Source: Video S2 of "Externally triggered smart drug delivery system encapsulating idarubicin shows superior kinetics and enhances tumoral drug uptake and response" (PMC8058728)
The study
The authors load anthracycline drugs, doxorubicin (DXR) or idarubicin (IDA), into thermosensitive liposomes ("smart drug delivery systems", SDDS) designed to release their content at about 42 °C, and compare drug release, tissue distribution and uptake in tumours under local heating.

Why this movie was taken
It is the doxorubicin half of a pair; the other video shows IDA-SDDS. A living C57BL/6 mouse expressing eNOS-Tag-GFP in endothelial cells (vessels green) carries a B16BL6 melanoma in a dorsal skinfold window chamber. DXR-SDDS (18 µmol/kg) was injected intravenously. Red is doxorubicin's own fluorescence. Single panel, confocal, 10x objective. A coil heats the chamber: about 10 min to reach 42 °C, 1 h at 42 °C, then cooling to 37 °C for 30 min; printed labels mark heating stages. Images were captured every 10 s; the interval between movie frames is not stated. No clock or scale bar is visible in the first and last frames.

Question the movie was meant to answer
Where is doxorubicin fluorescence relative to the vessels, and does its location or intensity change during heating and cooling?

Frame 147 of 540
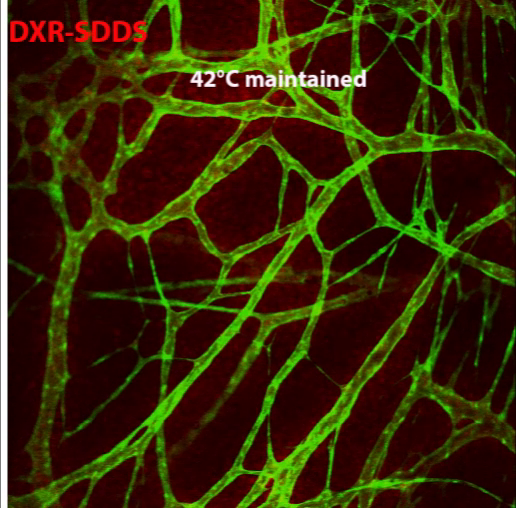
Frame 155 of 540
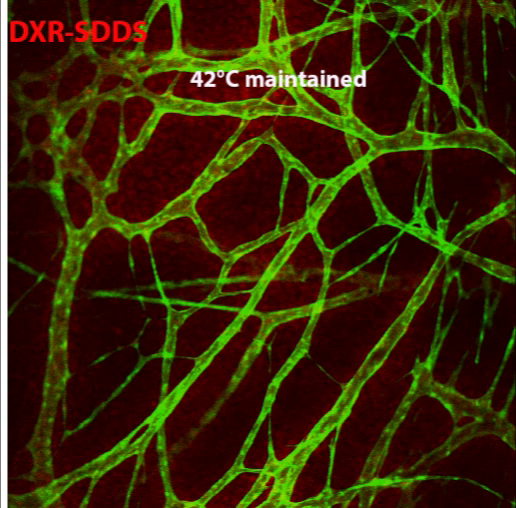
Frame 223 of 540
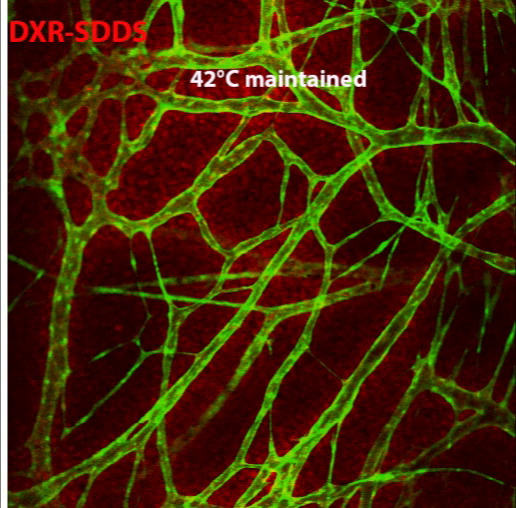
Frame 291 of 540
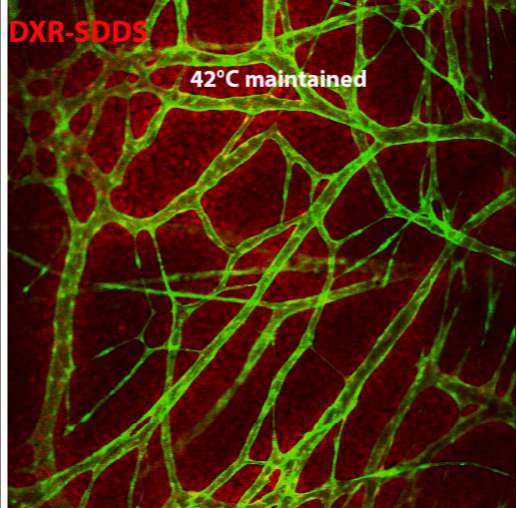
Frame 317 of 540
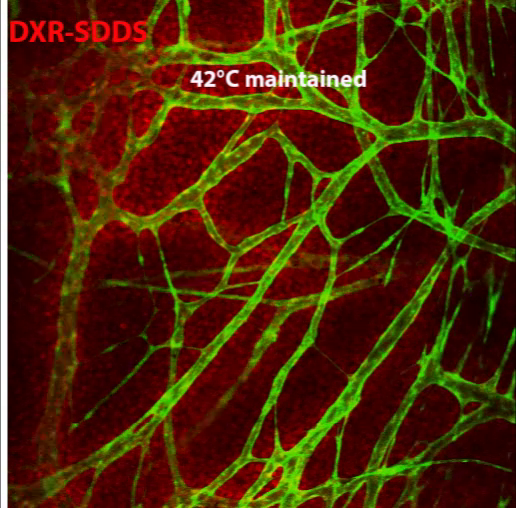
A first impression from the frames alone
A small vessel-ringed tissue island fills with doxorubicin later than the larger space next to it. Seen: around frames 155-246 the inside of this loop stays nearly dark although endothelium surrounds it on every side, while the much larger neighbouring space is already bright and speckled. By frames 369-403 the loop is about as bright and speckled as its neighbour. If drug simply spread from all nearby vessels, the most enclosed island should fill early. Inference: the mesh vessels may have been slowly perfused, less permeable, or late to carry released drug. Alternatively, their interstitium lay outside the focal plane until the tilt at about frames 323-369. My notes treated the mesh as part of the general fill and did not explain this lag.

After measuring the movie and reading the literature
Apparent late drug filling tracks microscope focus
A small vessel-ringed patch of tumour seemed to fill with doxorubicin late, but its centre filled alongside the bigger space next to it, and its later gain in brightness is shared with three other nearby patches and goes with a change in focus.

What cannot be tested comes first: the movie has no z-stack and no flow tracer, so neither depth nor blood flow is measured. Everything concerns one loop in one movie.

The reader proposed that a small patch of tumour enclosed by vessels fills with doxorubicin later than the bigger space beside it, perhaps because the looped mesh delivers drug late. I followed the patch and six neighbouring spaces through the movie.

The centre of the patch is not dark. Between frames 155 and 246 its red signal is 93-99% of the large space's, and both cross 6 of 6 brightness levels within five frames of each other. Two other small mesh spaces fill a little earlier than the large space.

A smaller effect is real. Drug is brighter next to vessels, so I compared pixels at equal distance from the edge. The patch sits at about 0.9 of the large space at frames 78-111, about 0.8 from 114 to 316, and 1.07 at 377-402. Three other small spaces on the left show the same fall and rise, so this is 4 of 4 and not special to the patch. The green vessel label, which drug delivery should not alter, moves with it (correlations 0.84-0.97). For the patch, red divided by green stays at 0.76-0.86 in every measurable window from frame 78. A brief focus loss at 149-151 dims red on the left more than in the large space, and not at right. That broadly meets the reader's own refutation condition.

Several results count against a pure focus account. At frames 60-75 the patch was already at 0.81 despite good focus, on a weak signal. Red around its vessels rose only about half as much as around the large space at frames 50-69. That could mean weaker early supply, but two mesh spaces with the same weakness filled early. At two focus dips, near 112 and 317, the patch's red did not fall with green. The red/green quotient drifts in two other mesh spaces, and the relation fails in the right-hand space. Green brightness is only a proxy for depth. I therefore put focus at about 80%, and late or poor perfusion at about 10%.

In the companion idarubicin movie, a different field, two large ringed islands do stay dark for long, so the measure can detect slow filling.

The paper describes average filling by distance from vessels. Fig. 4C shows this field, with the patch duller at 30 min and bright at 60 min, without comment. The nearest related study notes patchy doxorubicin and out-of-plane bias. The finding is best treated as a focus artefact, and local timing should not be read from this movie uncorrected.

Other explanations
1. Mesh vessels poorly perfused or late to carry drug (about 10%). For: the weak early vessel red around the loop (0.50-0.56 of large at 50-69). Against: the same early weakness is in meshA (0.43-0.47) and meshB (0.63-0.68), whose cores nevertheless filled earlier than the large space (rise of 50 at frame 167 for both vs 182); the loop's core kept pace; and the early weakness precedes the claimed interval. Vessel width and depth could also cause it. Flow was not measured.
2. Fixed lower drug level or permeability around the loop (about 6%). For: red/GFP near 0.8 persists. Against: it is not a lag, and void-edge geometry or video colour compression could give it.
3. Real late local gain or slower washout after about frame 340 (about 4%). For: core red/GFP rises slightly, and the loop ends brighter. Against: edge-matched gain is accompanied by GFP gain in 4 of 4 left voids.
4. Pure noise: rejected for the relative change (IQR about 0.02 in most windows).

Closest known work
Nearest opened: PMC6431439, real-time doxorubicin after release from thermosensitive liposomes. Same: patchy drug near visible vessels, signal in one case from vessels outside the confocal slice, and acknowledged out-of-plane bias. Differs: fibre confocal in a rat tumour, no ringed island, no focus-driven crossover. What is left as new is only a measured focus caution for this one movie, not biology.
PMC8058728 (opened): same experiment and Fig. 4C; general DXR filling, no island-level timing.
PMC4744262 (opened): same lab, mouse and chamber; retention over days, no filling order by loop in the passages read.
PMC4628091 (opened): same model, RGD liposomes; calls extravasation heterogeneous, no loop timing in the passages read.
PMC6037484 (listing only, not opened): motion as a problem for intravital quantification.

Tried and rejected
Core discs showed no lag; edge-distance matching exposed a 20% deficit, then compared with GFP. Extending this to all small left voids showed the change in 4 of 4, but also that red/GFP is not constant in meshA and meshC and fails in the right space. Vessel red was tested as a direct sign of late delivery: it is low early around the loop but also around two voids that filled early. No near-zero frame differences, so no frozen repeats. Frames with failed segmentation (113, 149-152, 260, 297, 301, 308, 309, 317, 320) were dropped. Positive control: core discs do detect slow filling in the right DXR space (rise of 50 at frame 278 vs 182 for large) and in two IDA islands (15.3 and 50.8 vs 231.9 beside vessels at frame 246).

